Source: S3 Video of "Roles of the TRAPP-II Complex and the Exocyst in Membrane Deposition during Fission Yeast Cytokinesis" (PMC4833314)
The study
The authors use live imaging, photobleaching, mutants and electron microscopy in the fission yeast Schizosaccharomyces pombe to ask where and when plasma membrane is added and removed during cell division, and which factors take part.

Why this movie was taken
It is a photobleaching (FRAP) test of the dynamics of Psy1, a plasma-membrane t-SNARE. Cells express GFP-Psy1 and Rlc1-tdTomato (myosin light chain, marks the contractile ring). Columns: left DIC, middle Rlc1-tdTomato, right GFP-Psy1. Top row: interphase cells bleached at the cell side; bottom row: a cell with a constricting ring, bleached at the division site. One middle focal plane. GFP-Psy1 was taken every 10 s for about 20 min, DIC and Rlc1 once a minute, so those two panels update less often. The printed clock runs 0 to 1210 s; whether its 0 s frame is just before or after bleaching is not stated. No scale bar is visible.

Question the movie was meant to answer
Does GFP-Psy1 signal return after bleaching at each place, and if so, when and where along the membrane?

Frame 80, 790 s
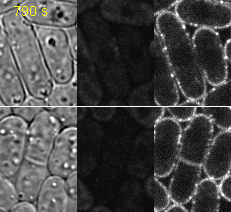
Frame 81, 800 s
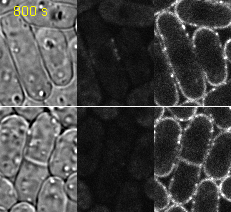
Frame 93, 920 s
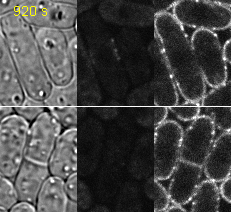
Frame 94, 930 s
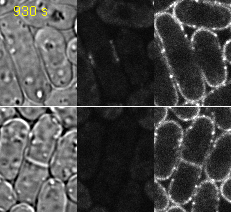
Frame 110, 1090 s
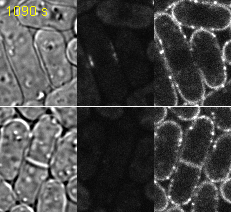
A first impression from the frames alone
A long-lived Psy1 punctum disappears from the cell middle as the myosin band appears there. Seen: three Psy1 puncta sit in a row on the unbleached side for most of the movie. The middle one is visible from the early frames to about 760 s, is weak by 790-800 s, and is not distinct from about 860 s. A smoother, slightly broad Psy1 line replaces it. Both flanking puncta stay in place and bright. When the Rlc1 streak becomes clear on this side (930 s and later), it lies in the interval between the flanking puncta, about where the middle punctum was. This qualifies the earlier note that puncta here hold throughout. Inference: the medial cortex may clear or flatten Psy1-rich folds or clusters as cytokinesis nodes load myosin, making a smooth zone for the ring. Alternatives: random loss of one punctum, ownership by the touching neighbour, or tilt at mid-length. Persistence of both neighbouring puncta argues against a simple whole-cell focus loss. It is one punctum in one cell.

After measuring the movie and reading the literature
A membrane spot fades during a focus shift
One bright membrane spot near the middle of one yeast cell really does fade before myosin is clearly seen there, but the picture changes focus in the same minutes, so this movie cannot show that the division machinery cleared it.

Psy1 is a plasma-membrane t-SNARE that forms long-lived bright spots along fission yeast cell sides. The first reader saw one spot near the middle of a cell vanish between two lasting neighbours, just where myosin then gathered, and proposed that the future division zone clears such spots.

What cannot be tested comes first. There is one spot in one cell and one focal plane, so neither repetition nor escape from the plane can be measured, and none of the other supplied movies carries Psy1 by caption.

The fade is real. After drift correction the spot falls from 171-185 grey levels to about 111 by frames 89-93 while the membrane line stays near 120-126. It is not bleaching. Several details need correcting. The upper flanking peak dimmed from 244 to 143 and re-brightened above 210 as the middle spot faded. The lower flank belongs to the neighbouring cell. The spot lies at the edge of the later myosin streak, and it reached its floor before the first clearly raised myosin image, although myosin was refreshed only every 13 frames.

During the same minutes the view changed. DIC outlines alter between frames 68 and 81, with the shift-corrected match falling to about 0.60 in both rows. The GFP pattern around the cell changes fastest at frames 80-86, and drift quickens. In the bottom row, registered spot losses go from 0 of 24-26 per window before frame 68 to 4 of 26 and 4 of 25 afterwards. In the top row two spots brighten 5-7 pixels from the band as the middle spot fades.

One strict test went against this reading. In the registered top row the middle spot is the only loss among 17 in frames 68-88, and it is 2 pixels from the band. Bottom-row losses are clustered, and the fade begins before the largest DIC step. I therefore lower the focus or tilt explanation to about 60%, and give local clearing about 20%. The coincidence with the view change is seen; its causal role is inferred.

The source paper shows a smooth Psy1 band around compact rings and reports it as accumulation; one such cell in Fig 1B has few spots there, while the one ring-assembly cell keeps spots. If clearing occurs, that picture places it later than node stage. Fig 1A and Fig 2I-K do not test it. The nearest related clearing is of ER-plasma membrane contact proteins from the division site (PMC11449445). I found no paper following Psy1 spots at this stage.

Z-stacks of Psy1, Pil1 and Rlc1 from G2 through ring maturation, counting spots inside and outside the band, would decide it.

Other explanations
1. Medial clearing of Psy1 puncta as nodes form (about 0.2). For: M is the only registered top-row loss in frames 68-88, 1 of 17, and lies 2 px from the later band; Fig 1B shows a smooth zone with few puncta in 1 compact-ring cell. Against: n = 1; a focus change in the same minutes; puncta brighten 5-7 px from the band at the same time; M is at the band's edge; in Fig 1B the 1 ring-assembly cell still has puncta near its ring, so clearing as early as nodes is not expected from it. Not tested: puncta density inside and outside the band, other cells, mid1 mutants.
2. Ordinary loss of one punctum (about 0.12). Against: no loss over 25% in five registered top windows to frame 68, with 17-21 overlapping puncta each. For: the upper-flank peak dimmed slowly by about 40% over frames 1-62, so slow loss without a band does occur.
3. Ownership by, or mixing with, the neighbour (about 0.08). Membranes are too close to resolve at M; its fitted position (w -0.1 to -0.4) favours the long cell.
4. Bleaching or display scaling: rejected, since the membrane line is steady.

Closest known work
Nearest: PMC4833314 (source, opened; figures 5, 6, 22, 29, 30, 37, 38): smooth medial Psy1 band at ring maturation. Differs: later stage, still image, no punctum followed.
PMC11449445 (opened): Duc1 is excluded from the fission yeast division site through mitosis and ER-PM contacts are largely absent there during constriction. Same kind of medial clearing; different proteins, no Psy1.
PMC9045820 (opened): fission yeast eisosomes disassemble within minutes after hypotonic shock of protoplasts; not at the division site.
PMC12132285 (opened): no match for eisosome, Pil1 or Psy1.
What would be left as new: loss of Psy1 puncta specifically at node stage, which is not established here. Ten searches found no paper following it.

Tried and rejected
First registration failed on a library option, replaced in a check. Automatic track ends and starts were fragmented by drift, so rejected. Unregistered follower control gave 0/31 and 0/33 top, 0/43 and 0/41 bottom losses over 30% in frames 10-40 and 35-65, then 2/33 and 3/44 in 65-95, with 5 gains in each row; its spots could slip to neighbours, and of its two top losses one is M. The other (y 44, x 67) is outside the registered control's margin and was not rechecked. My first report said most losses were far from the band; the registered test does not support that for the top row and I withdraw it. A check allows a 2-px search, registers each panel as one rigid body, and uses a 25% threshold with overlapping windows. Raw DIC correlation (0.157) exaggerates the step through drift, so a check is used. Fig 1B puncta could not be counted, as the figure is not available as pixels.

